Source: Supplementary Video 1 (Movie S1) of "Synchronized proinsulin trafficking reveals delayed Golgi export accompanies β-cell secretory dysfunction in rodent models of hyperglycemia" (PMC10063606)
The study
The authors use RUSH, a system that holds a cargo protein in one compartment and releases it on demand, to follow proinsulin through the secretory pathway in primary rodent β-cells, and compare healthy cells with cells from hyperglycaemic models.

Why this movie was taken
It is part of the basic description of the reporter in normal cells. Islet cells from C57BL6/J mice were infected 48 h earlier with an adenovirus that uses the rat insulin promoter. It expresses a streptavidin hook targeted to the ER and proCpepRUSH, human proinsulin carrying a streptavidin-binding peptide and superfolder GFP within the C-peptide (green, the only channel). The hook is designed to hold the reporter until biotin (200 µM) competes it off. Single panel, live Airyscan confocal, 37 °C; z-stacks of 7 slices 1 µm apart, every 30 s. Filming starts 12 min after biotin; the printed clock runs from 00:12:00 to about 02:01:44 (h:min:s). Scale bar 5 µm. No organelle or nuclear marker is shown.

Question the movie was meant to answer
After biotin is added, how do the location and appearance of the proinsulin reporter in the cells change, if at all, and when?

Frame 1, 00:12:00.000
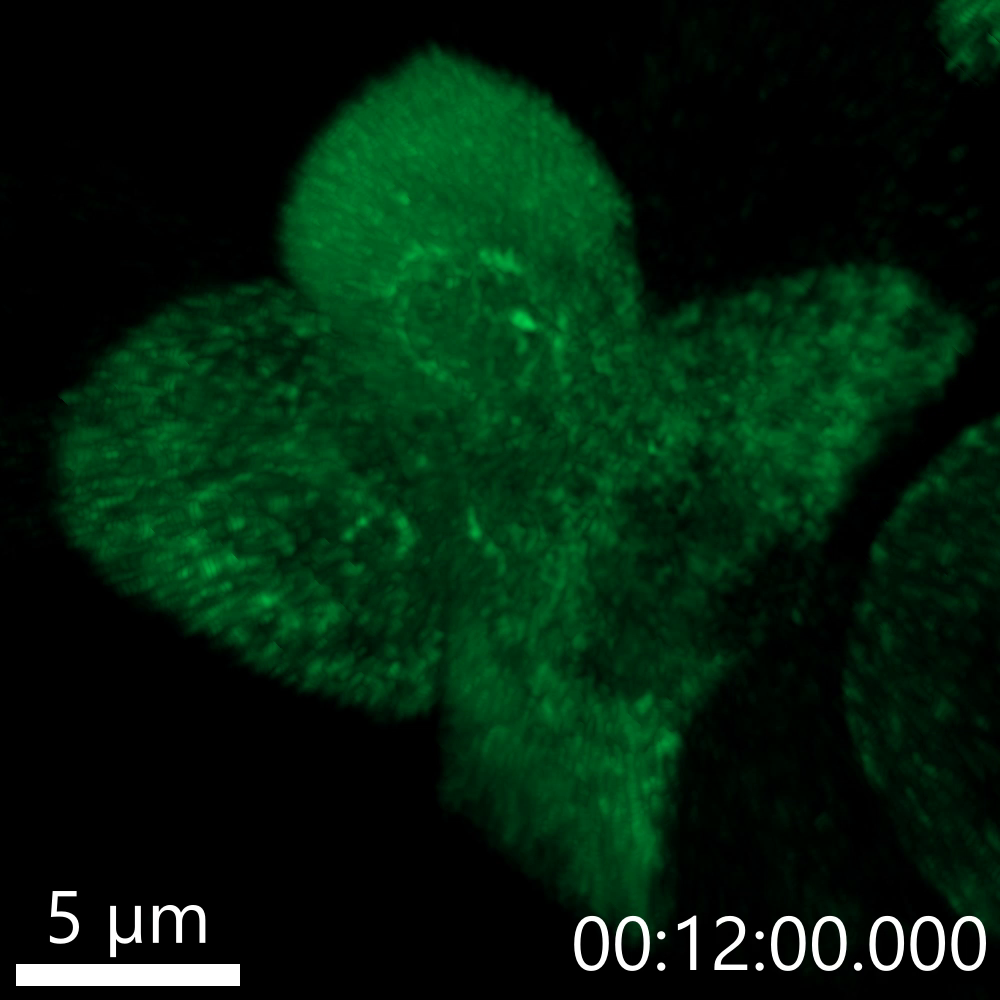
These mouse β-cells make insulin as proinsulin, which folds in the endoplasmic reticulum (ER), travels in COPII carriers to the Golgi, and is packed in the trans-Golgi into granules where convertases cut it into insulin and C-peptide. That is the route known from other work. Here a streptavidin hook in the ER holds the reporter until biotin takes over its binding sites, so a pool normally spread along the pathway should leave nearly together. Because the superfolder GFP sits in the C-peptide, it should stay visible after processing, so the signal alone cannot separate proinsulin from cleaved C-peptide.

At 12 min after biotin, most reporter still appears to be in the ER: it fills the cytoplasm of the clustered cells as a fine mesh or haze reaching the cell edges. Expression varies between cells, as expected from uneven viral infection. Export may already have begun, since the uppermost cell has a broken, beaded arc and a few brighter patches deep in its cytoplasm, and the cells below it have short curved ribbons. These are probably ER exit sites, intermediate compartments or early Golgi, though the arc could also be ER around a nucleus. Without a Golgi marker or a pre-biotin frame, I can't tell whether they formed after release or reflect leakage from the hook.

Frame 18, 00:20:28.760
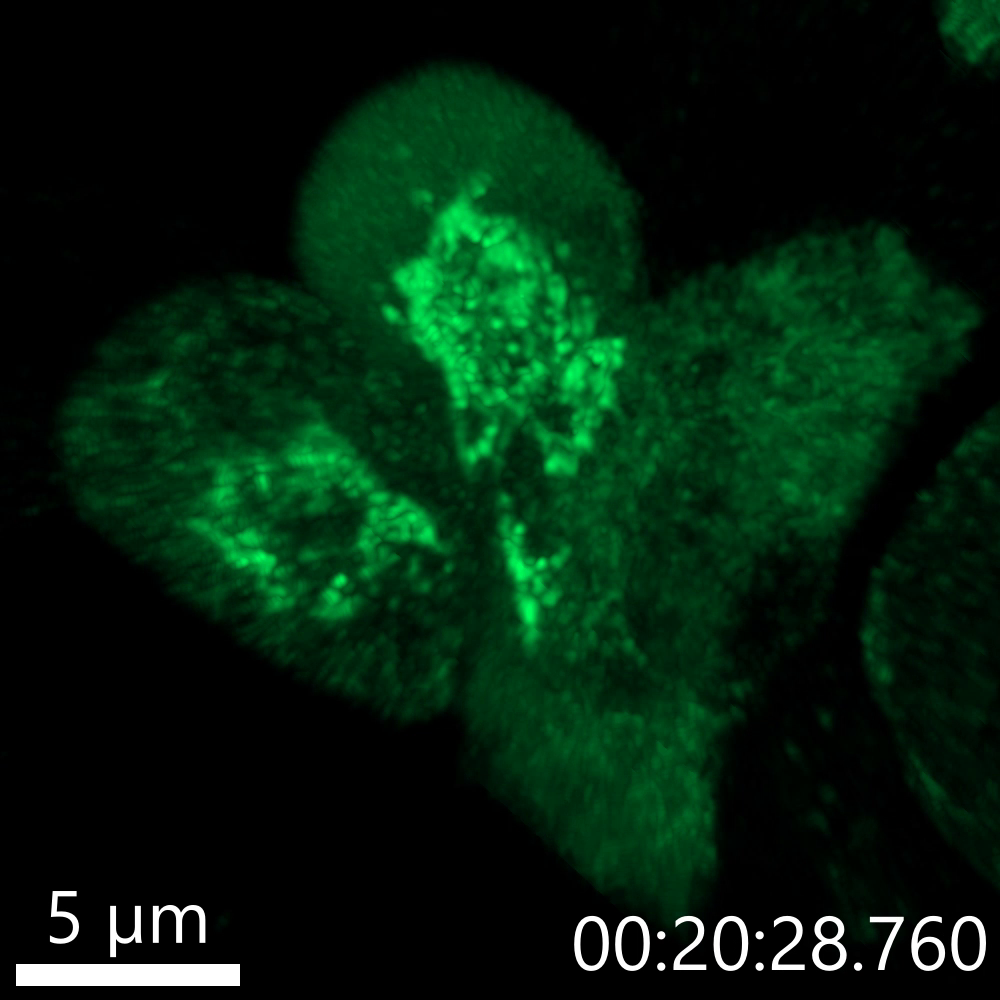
Released proinsulin is now moving from the ER into the Golgi in a wave lasting minutes. In the uppermost cell, the faint arc thickens in place into a ribbon by about 13.5 min, then fills out into a bright basket by 16 to 17 min. The left cell builds a dimmer ring, and a short ribbon grows near the junction with the lower cell. The surrounding haze fades in the upper and left cells as these structures brighten, so cargo is being transferred; bleaching alone would not produce the local gain. This makes early Golgi the better reading of the first arc, rather than ER around a nucleus.

The right and lower regions keep much of their haze, so some reporter probably remains in the ER; export may be slower there.

By 20 min the upper basket looks more beaded, with a few spots beside it. Cargo may be reaching dilated cisternae or budding trans-Golgi carriers, but granules are not yet evident at the cell edges.

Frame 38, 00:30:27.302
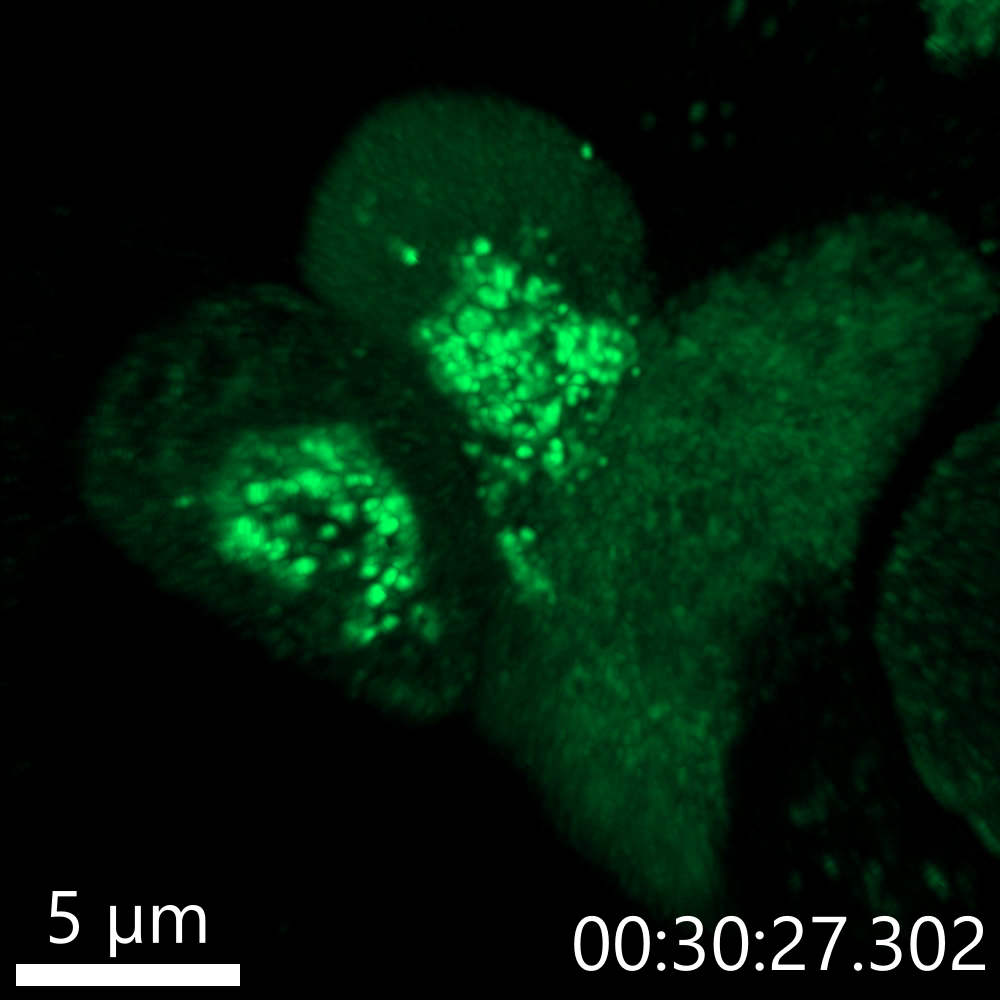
The Golgi is now concentrating the reporter into discrete bodies, consistent with the packaging stage of granule formation. In the upper and left cells the ribbons are still mostly continuous at 22 min, turn beaded by 24 to 25 min, and by 27 to 30 min are largely separate round bodies. Those that can be resolved are about 0.25 µm across at half-maximum in the upper cell and 0.4 µm in the left cell; a few larger ones look hollow. Mouse insulin granules average 0.36 to 0.41 µm by electron microscopy (PMC7748794), so these could be immature granules as well as trans-Golgi cisternae or unresolved clusters.

Export beyond the Golgi may be starting: from about 27 min the upper cell has a bright spot near its free edge, by 29 to 30 min another lies beside the cluster, and puncta spread from the left ring. Most cargo remains near the Golgi, so this is not yet mass dispersal, and no secretion is shown.

A very dim cell beside the lower region already has separate puncta by about 21 min, before its brighter neighbours break up their ribbons, so a small cargo load may pass through faster. The right and lower regions still show haze without a new Golgi-like cluster of their own, so "slower export" there remains unproven; the reporter may be poorly released or retained.

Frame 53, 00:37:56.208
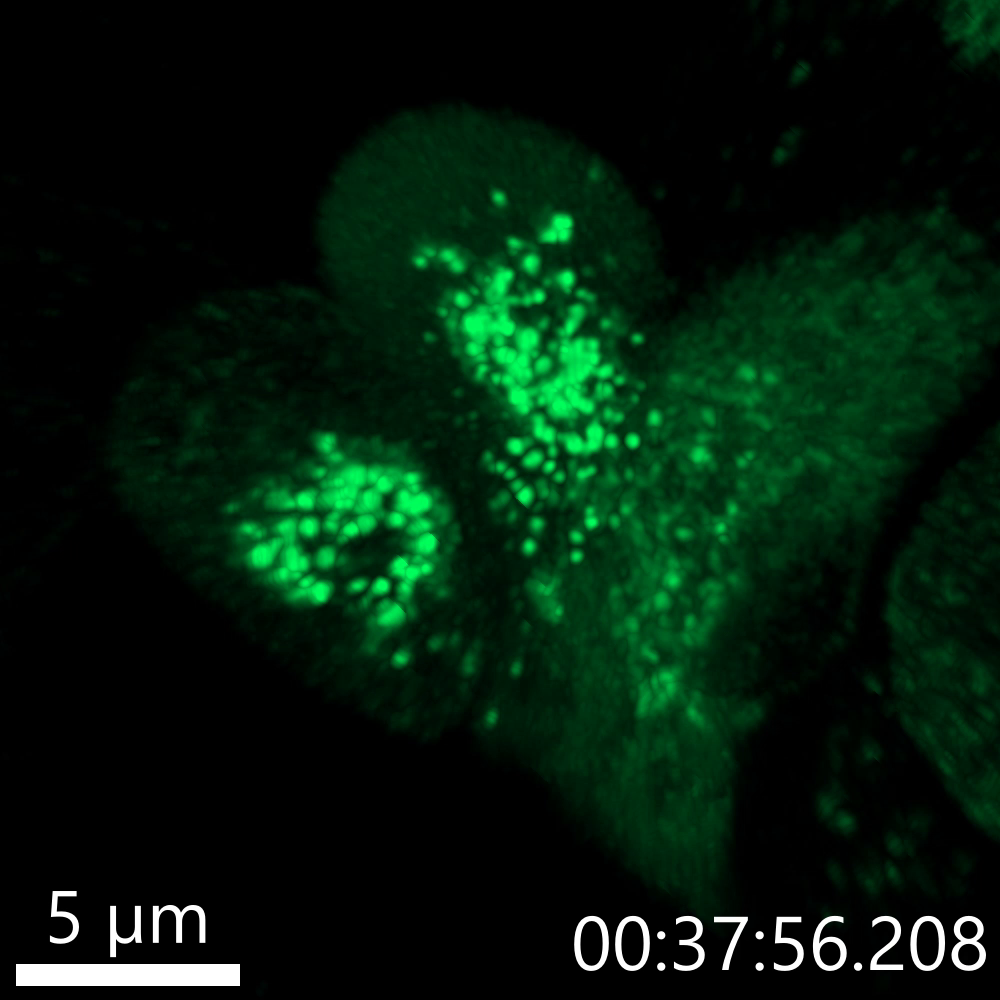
The upper cell has moved from packaging to dispersal, with carriers leaving the Golgi region. Its crowded cluster loosens steadily from about 32 min, and by 35 to 38 min well-separated round puncta lie a few micrometres away, both toward the free edge and along the junction below. Many are about 0.3 to 0.5 µm, which fits immature granules budding from the trans-Golgi and probably being carried along microtubules, though no single budding event can be followed. A dense core remains, so packaging continues. The left cell is less advanced: its ring stays compact, now made of rounder bodies, with only a few puncta outside it.

The right and lower regions now show what was missing earlier. A faint patch in the lower part brightens from about 32 to 34 min, and dim puncta and patches appear through the haze by 35 to 38 min. This supports delayed export over permanent retention, although some puncta near the junction could belong to the overlapping upper cell. Nothing here demonstrates secretion.

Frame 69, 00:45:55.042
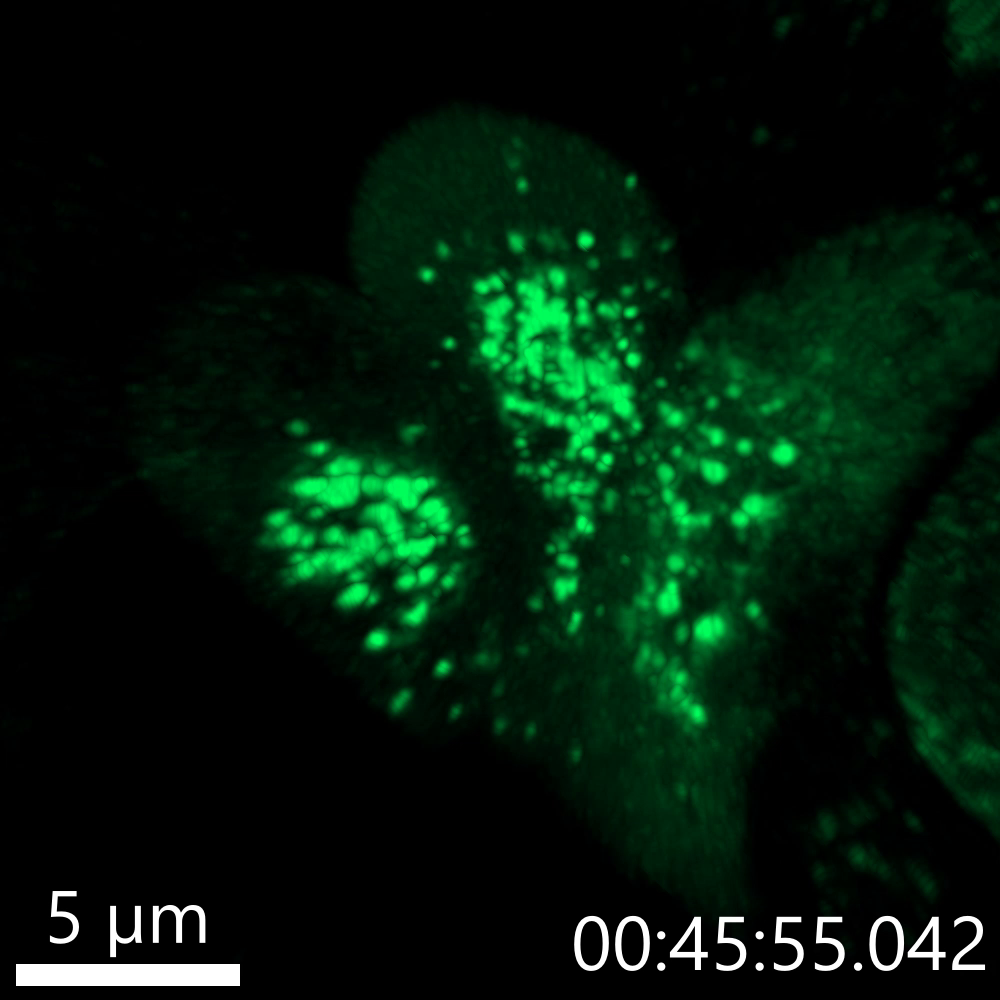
The right-hand cell now joins the wave, gathering its reporter into discrete bodies some 15 to 20 min after its neighbours. Its dim patches link into a beaded, elongated loop, a Golgi-like stage fainter and looser than its neighbours' ribbons. By 44 to 46 min a scattered chain of bright bodies, typically about 0.3 µm across and a few near 0.5 µm, runs down toward the lower region. The haze in its outer arm has fallen to about half of its starting level by 46 min, which strengthens delayed export over retention. The haze that persists is probably ER cargo still to leave.

The upper cell keeps dispersing carriers: its cluster is divided into finer puncta, many near 0.3 µm, with single ones reaching the free edge and a file trailing along the lower junction. The left cell's open ring fills in from about 42 min, and more puncta appear toward its lower edge, so its dispersal is starting. Both clusters remain bright, so much cargo has yet to leave, and secretion remains unshown.

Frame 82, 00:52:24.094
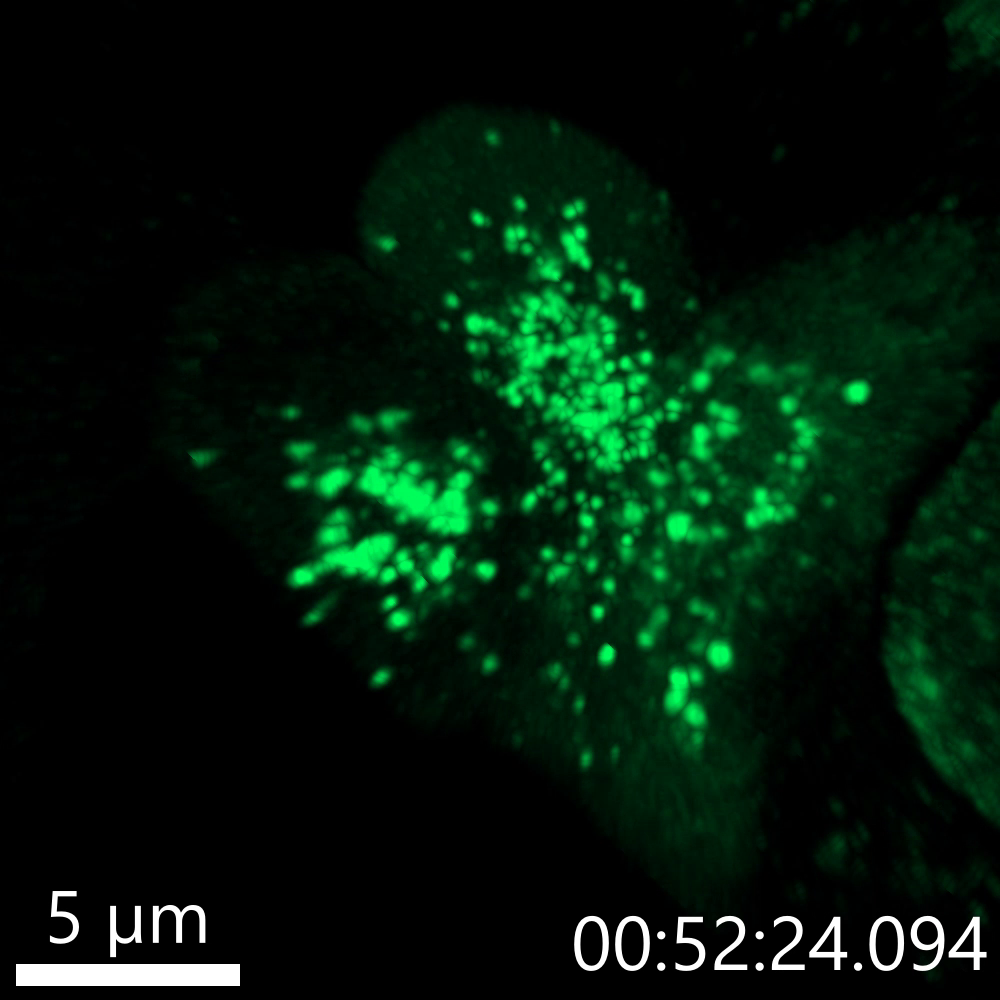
Dispersal now dominates in the upper cell, whose Golgi-region cargo has largely resolved into separate carriers. The last bright, merged patches of its cluster break up between about 49 and 52 min into a swarm of puncta near 0.3 µm, a size fitting immature or newly formed granules. Groups extend toward the free edge, and the file along the lower junction spreads into a scattered field. Most carriers still sit near the old Golgi site, so budding is probably outpacing long-range transport, although 30 s sampling would miss fast runs along microtubules.

The left cell follows: its cluster opens into separate bands and bodies. Those resolved are mostly 0.3 to 0.5 µm across, with outlying puncta, one near its far edge from about 49 min. In the right cell, haze thins further as bodies gather in a loose arc and one bright body lies farther out, so ER export and packaging seem to overlap there. Some small puncta at its junction may belong to the upper cell. Reaching an edge does not show docking or secretion.

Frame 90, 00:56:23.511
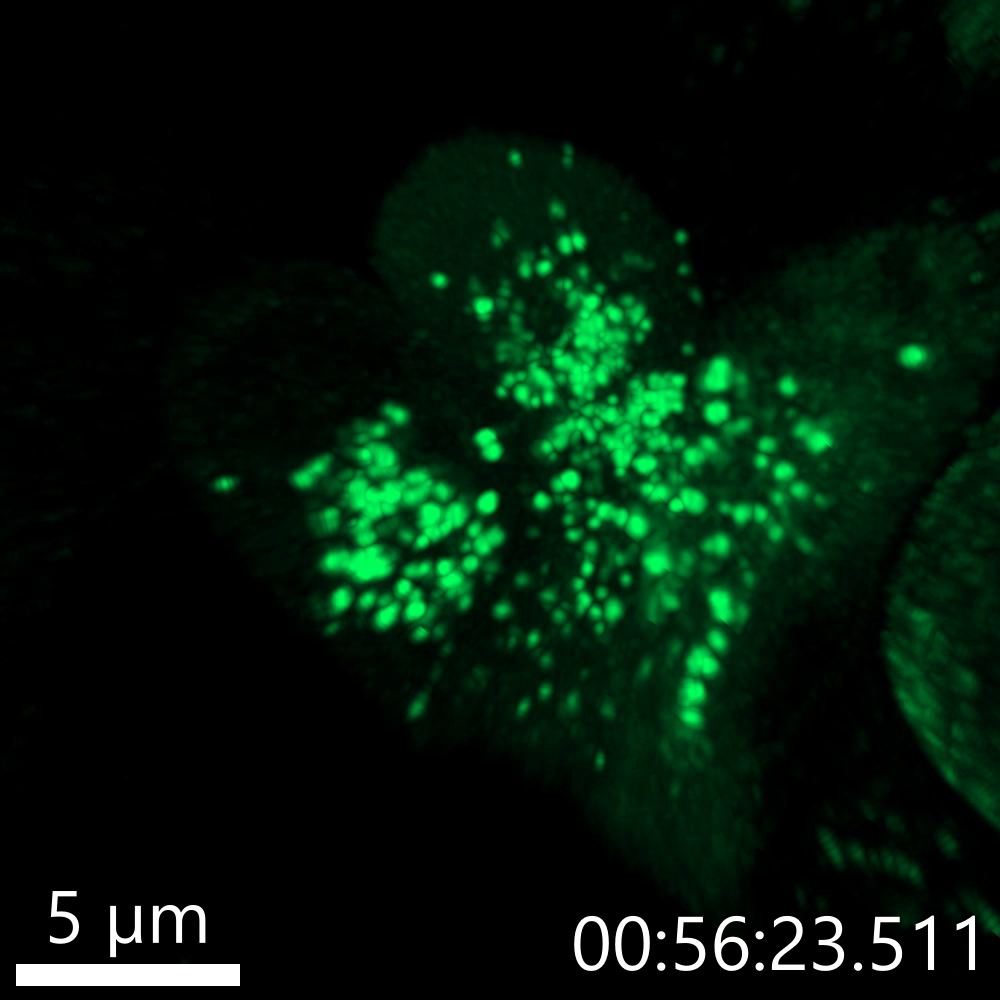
The left cell is now dividing its Golgi-region cargo into separate bodies, following the upper cell. Its merged bands at 52 min become mostly round bodies about 0.3 to 0.5 µm across by 56 min. One part of its cluster extends toward the upper cell at about 53 min, and by 54.5 min a pair of bodies sits apart there and stays separate. This fits carriers separating from the trans-Golgi, although already separate bodies could simply have moved between frames. On the other side, a lone body stays within about 1 to 1.5 µm of the far edge throughout, so a carrier can be held there while most remain central.

The upper cell's crowd of fine puncta loosens into uneven groups, with only a few at its free edge, so long-range dispersal is still limited. Some carriers may be waiting, perhaps tethered or still maturing, near the Golgi.

The right cell continues packaging: its bodies brighten and a clearer file forms in its lower part. Its outlying body shifts only about 1.5 µm in 4 min, much slower than typical motor-driven runs, though pauses between runs could be hidden. Some haze remains, and secretion is still unshown.

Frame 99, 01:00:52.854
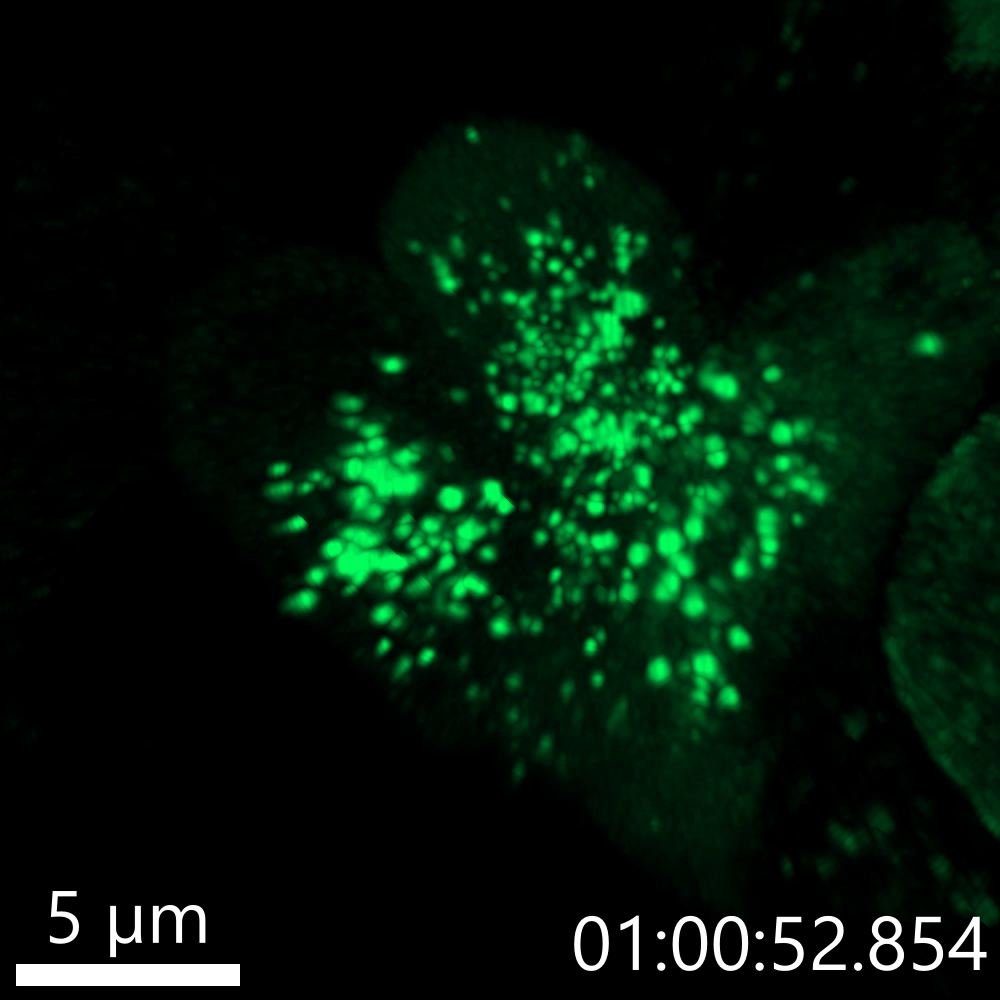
The left cell has now begun to disperse its carriers, while its Golgi region still holds much of the cargo. From about 58 to 59 min, bodies separate around the cluster, and by 61 min several lie toward the cell's far and lower edges and one sits apart on its upper side. Two bright merged patches persist, so packaging probably continues. The pair I suggested was separating from this cluster has moved about 1 µm back toward it, so displacement from the Golgi is not one-way.

The upper cell's fine puncta spread more evenly, with more in the half toward its free edge, but few reach that edge. This fits short, back-and-forth transport or local tethering better than a directed exodus. In other β-cell work, granules move with no net direction through a tangled microtubule mesh (PMC9305484).

In the right cell, the lower file breaks up into scattered round bodies, mostly 0.25 to 0.45 µm, so its packaging is moving into early dispersal. Its outlying body shifts only about 0.5 µm, and remaining haze suggests some ER cargo. No secretion can be identified.

